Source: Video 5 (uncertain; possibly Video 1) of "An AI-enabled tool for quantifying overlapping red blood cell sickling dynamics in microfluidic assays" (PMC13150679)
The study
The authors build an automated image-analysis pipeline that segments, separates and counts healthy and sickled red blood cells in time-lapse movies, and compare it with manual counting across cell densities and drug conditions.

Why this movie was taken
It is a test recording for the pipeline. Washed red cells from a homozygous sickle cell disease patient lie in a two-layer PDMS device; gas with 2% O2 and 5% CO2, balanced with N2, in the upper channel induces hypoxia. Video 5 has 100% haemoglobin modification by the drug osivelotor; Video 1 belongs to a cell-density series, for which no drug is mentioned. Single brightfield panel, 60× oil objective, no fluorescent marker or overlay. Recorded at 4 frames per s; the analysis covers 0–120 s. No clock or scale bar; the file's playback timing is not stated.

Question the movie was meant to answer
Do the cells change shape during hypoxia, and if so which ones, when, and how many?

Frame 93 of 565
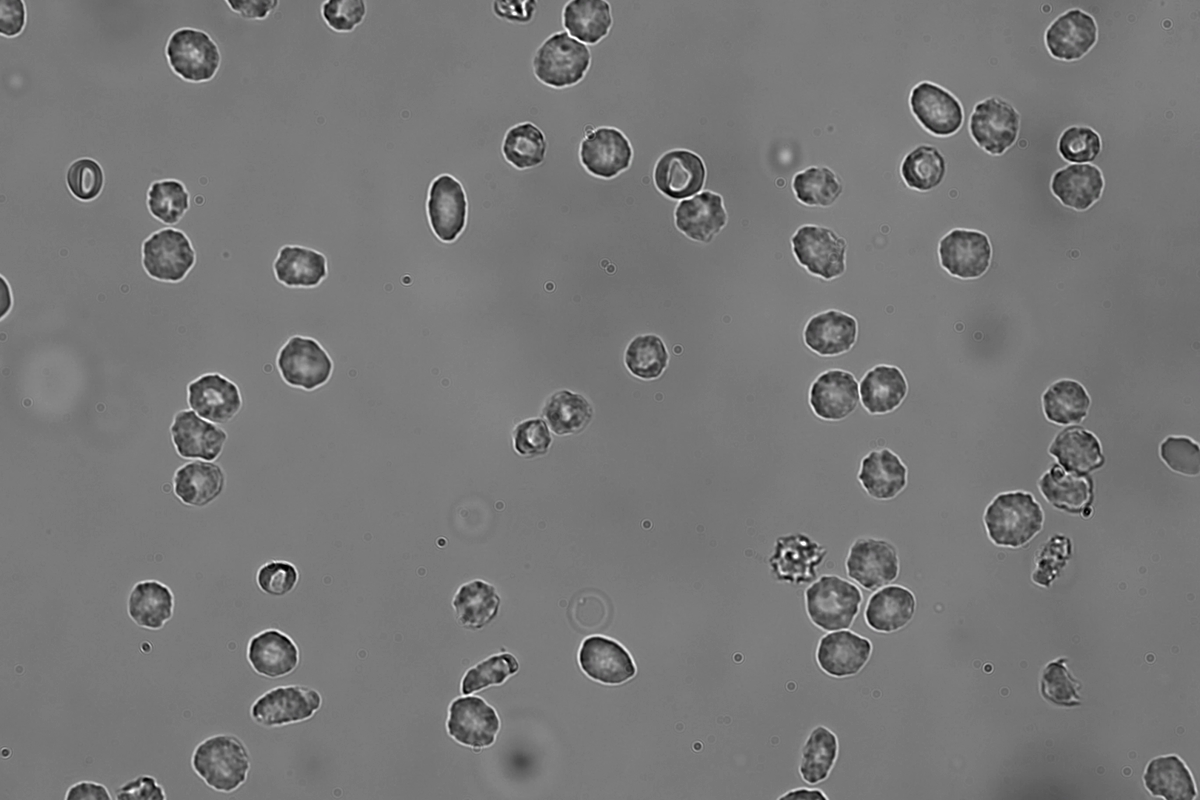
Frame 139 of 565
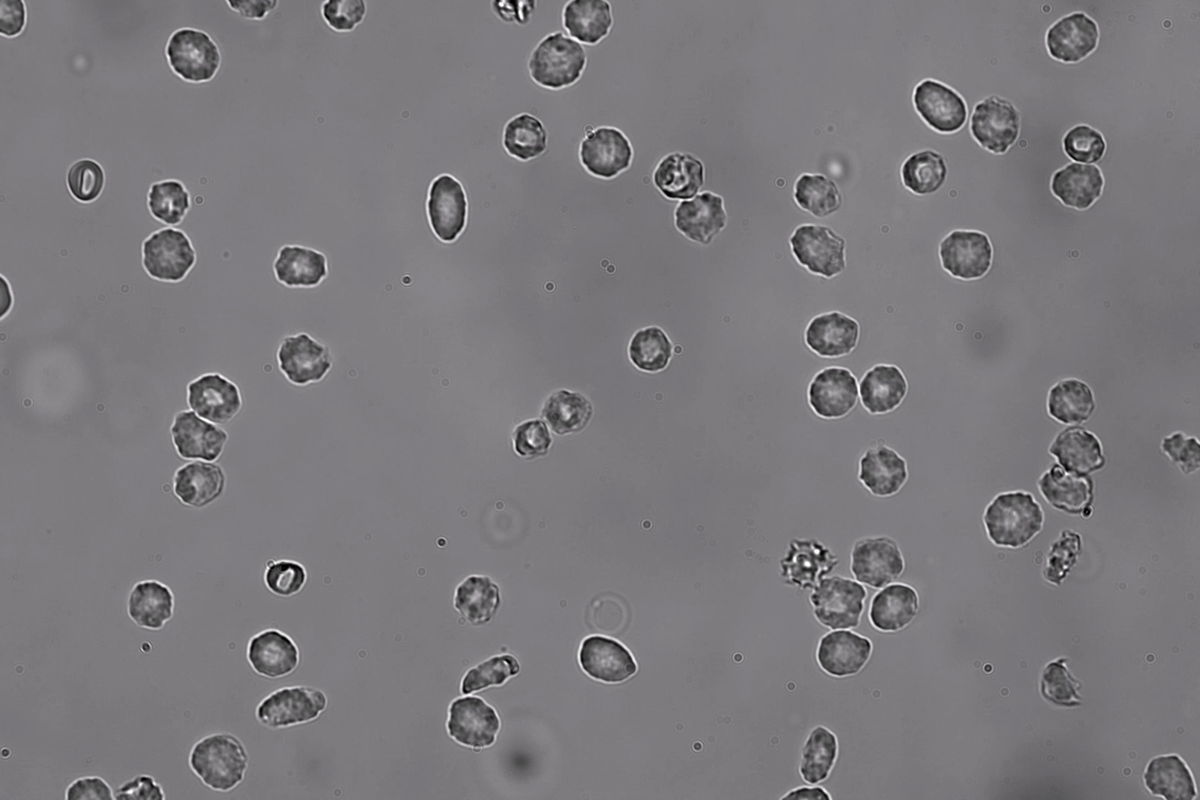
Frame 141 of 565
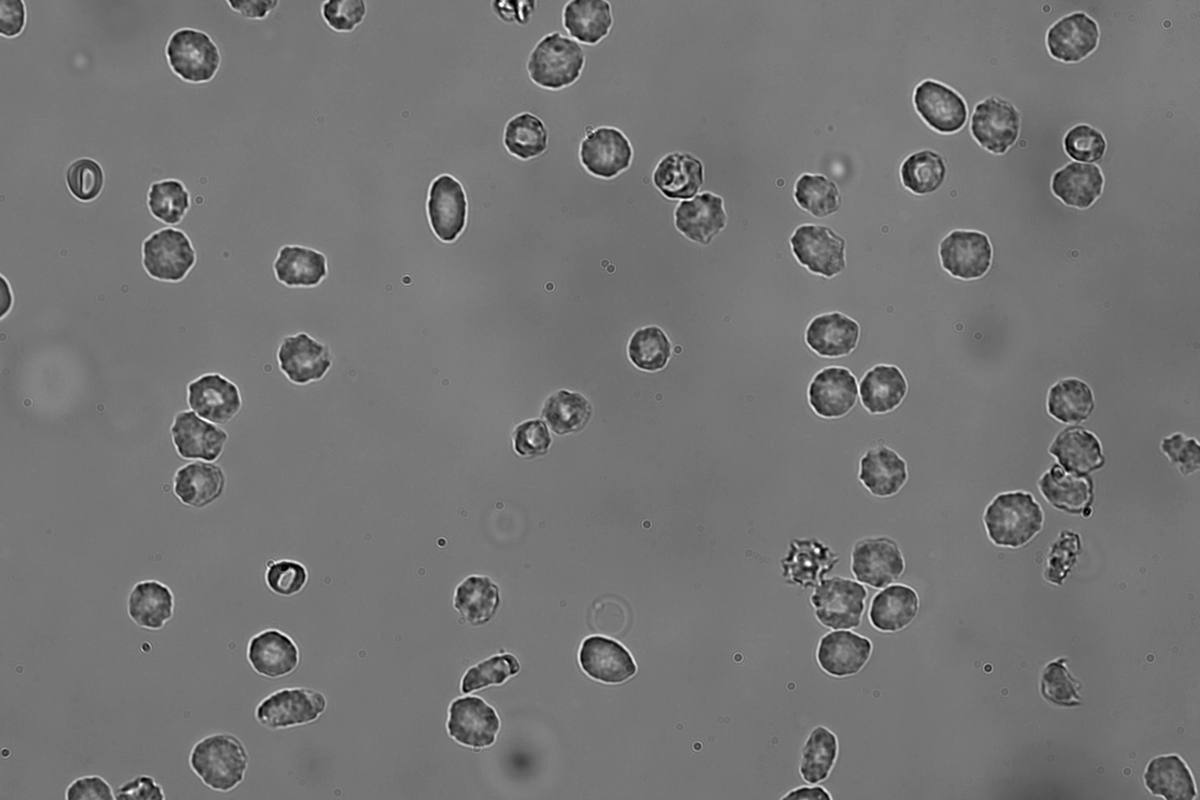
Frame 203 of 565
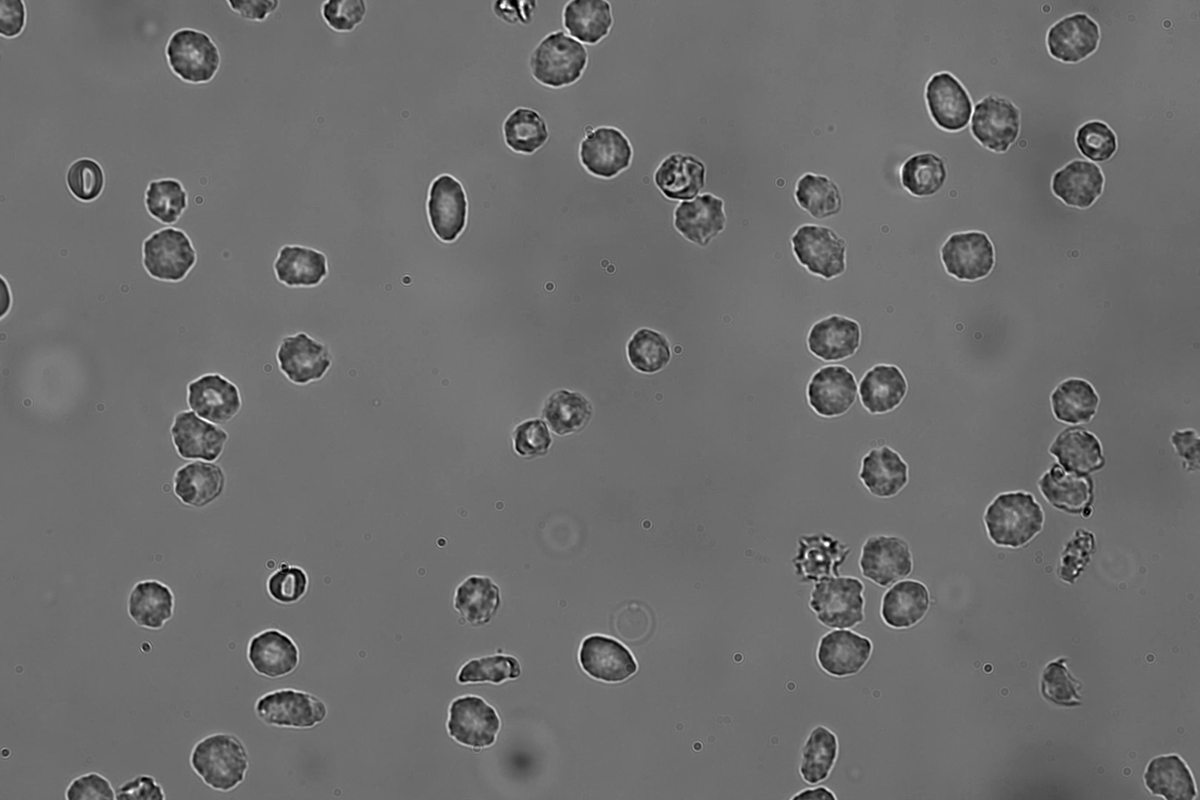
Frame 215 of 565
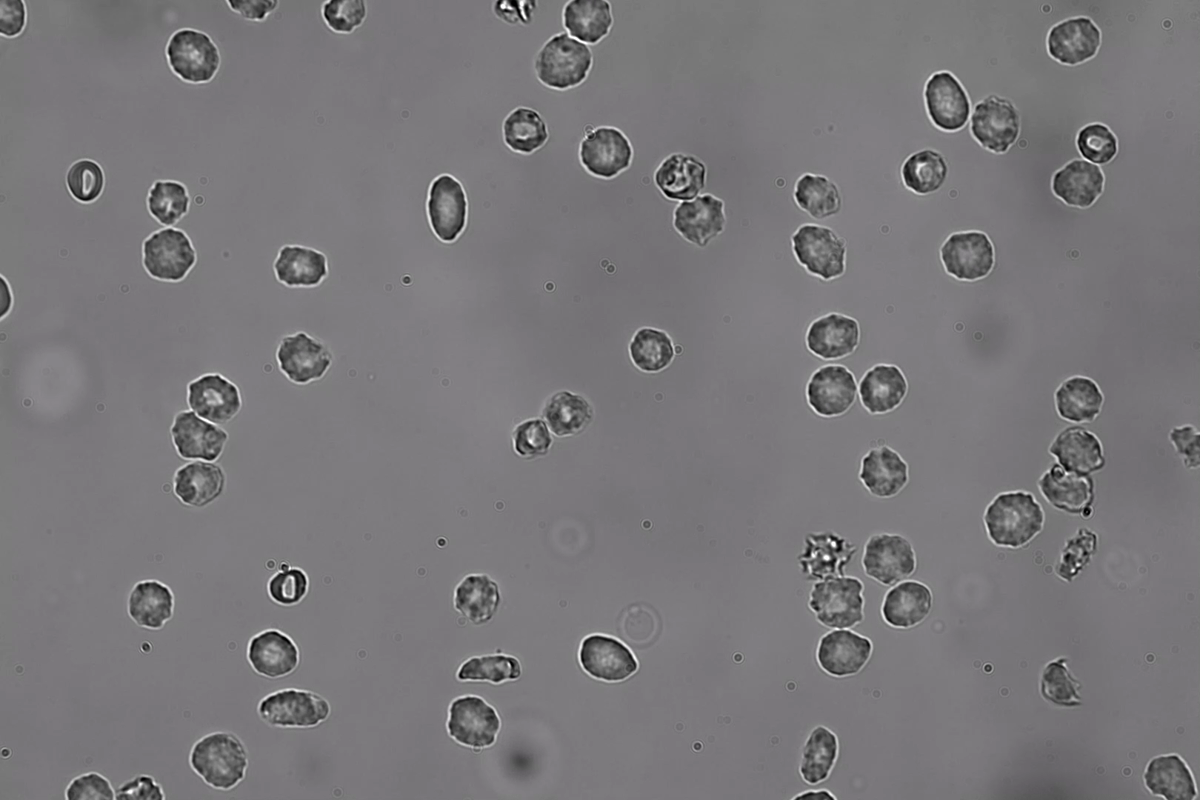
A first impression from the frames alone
First to sickle tend to be last to recover. Measured earlier in these notes: onset and recovery order are inversely related (rank correlation about -0.54 across 34 cells), and the elongated cell still looks patchy at frames 516-565 while most cells are smooth. Inference: one cell property, such as haemoglobin S concentration or low fetal haemoglobin, could set both nucleation delay and the oxygen level needed to melt fibres. An alternative is age of gel: early cells had longer for fibres to bundle. The elongated cell was textured from the start, so part of its late recovery may be fixed structure.

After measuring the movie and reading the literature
First cells to sickle tend to recover last
In sickle-cell blood put through one low-oxygen spell, red cells that sickled earlier tended to smooth out later when oxygen came back: 48 of the 75 earliest cells in four drug-free movies were in the last third to recover for their position and only 6 were in the first third.

The cause was not tested: no recording varies the hypoxic hold or repeats the cycle, and no haemoglobin, HbF or oxygen was measured per cell. What is established is an order.

When oxygen is withdrawn, each red cell turns from smooth to granular within a few frames and stays so until oxygen returns. I timed both changes from internal texture. In the main movie, Case 1 of the paper, earlier cells clear later: rho = -0.79 in 32 of 62 tracked cells, and -0.72 with a second texture measure in 30. It is a tendency. Of the ten earliest cells five are in the last third to recover for their position and one in the first; of the eleven latest, eight are in the first third and none in the last. Recoveries span only seven frames. The elongated cell named by the first reader returns nearly to its starting look by frame 565, so its patchiness at 516-540 was mostly melting texture.

Raw correlations in the other drug-free movies are weak and not significant (-0.28, -0.12, -0.23). There the returning oxygen sweeps across the field and position accounts for about half of recovery time. With position removed the order returns: -0.59, -0.86, -0.49, or -0.51, -0.85, -0.38 by the second measure. Over the four drug-free movies 213 of 272 pairs of cells under 100 px apart recover in opposite order and 59 in the same order. Case 4 is weakest and loses significance in the middle 80% of onsets. The osivelotor movie shows nothing in 19-36 cells, too few to be a real negative. Three of the four drug-free movies share one patient.

A stable oxygen threshold per cell predicts the order, and also that recovery depends steeply on onset among early cells and weakly among late ones, as seen in all four movies. Gel ageing that slows with time predicts the opposite curve, but age and onset are the same variable here, so it is only disfavoured. Against composition, initial darkness follows the order clearly in one movie of four and explains little of it.

The paper plots population counts to 120 s and no recovery. The nearest paper found no unsickling difference between two cells; theory implies the order. New, as far as I could search, is the cell-by-cell pairing. I put the threshold cause at about 65%.

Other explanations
1. Gel age (early cells have longer to bundle fibres), about 22%. Age is exactly recovery minus onset, so one hold per movie cannot separate it from composition. Against: if bundling slows with time, young gels (late onsets) should show the steeper slope; the reverse is seen in four movies. For: s004, with gel ages 192-463 frames, still has a clear slope in late cells (-0.07, CI -0.10 to -0.05), as proportional ageing would give. It may act together with composition.

2. Position in the gas field, about 3%. In main there is no position trend; in denser movies the recovery front hides the relation; near neighbours show it. A front finer than a quadratic surface is not excluded, but pairs under 100 px limit it.

3. Fixed structure or irreversibly sickled cells, about 3%. The relation holds without them; cell 55 returns close to its starting look.

4. Timing-threshold artefact, about 2%. Stable across thresholds and a second metric.

5. Per-cell oxygen exchange rate, about 5% with other causes. A slow exchanger would be late both ways, giving a positive correlation (inference).

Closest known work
Nearest: PMC11008125 (opened at search terms). A closely similar assay, 120 s sickling then 30 s unsickling. Two single cells are followed, one finishing sickling within 36 s, one starting after 56 s; it reports no significant difference in their unsickling. Same: onset and recovery in one cell. Differs: two cells and the opposite conclusion; the recovery spread here is about 2 s in main, easily missed with two cells. Left as new: the cell-by-cell inverse order over 231 timed cells.

PMC5367819 (opened at search terms): model using Du et al. data; mean sickling delays by shape 8.7, 19.8 and 23.6 s, unsickling delays 10-15 s; no pairing within a cell in the passages read. Du et al. itself was not reached and could hold such data.

PMC7334536 (opened at search terms): theory that haemoglobin concentration and saturation place a cell above or below the solubility line and that delay is extremely sensitive to composition; says individual-cell delays at physiological deoxygenation rates were lacking. It implies the inverse order; the passages read do not test it.

PMC3033152 (abstract only): dense cells polymerise at mild hypoxia and may keep polymer at normal oxygen. Same direction for the dense extreme only.

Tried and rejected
Raw correlations in the dense movies looked like non-replication; a recovery front explains 49-63% of recovery variance, and neighbour pairs plus quadratic position removal recovered the effect. Cell radius and texture grain do not explain the relation. Texture amplitude goes with late onset and early recovery in main (0.45, -0.45), but only with onset, not recovery, in s003 and s005 and with neither in s004; adjusting for it leaves -0.77 in main and -0.51 to -0.76 in the others. A relaxed filter for osivelotor cells still gave nothing. The first segmentation leaked into background; a halo ray check was added for the other movies. About half the tracked cells were dropped as untimeable: 231 of 504 kept in the drug-free movies, so ringed, folded and drifting cells are under-represented. Eight searches and three papers read at search terms found no paired per-cell data beyond the two-cell example.

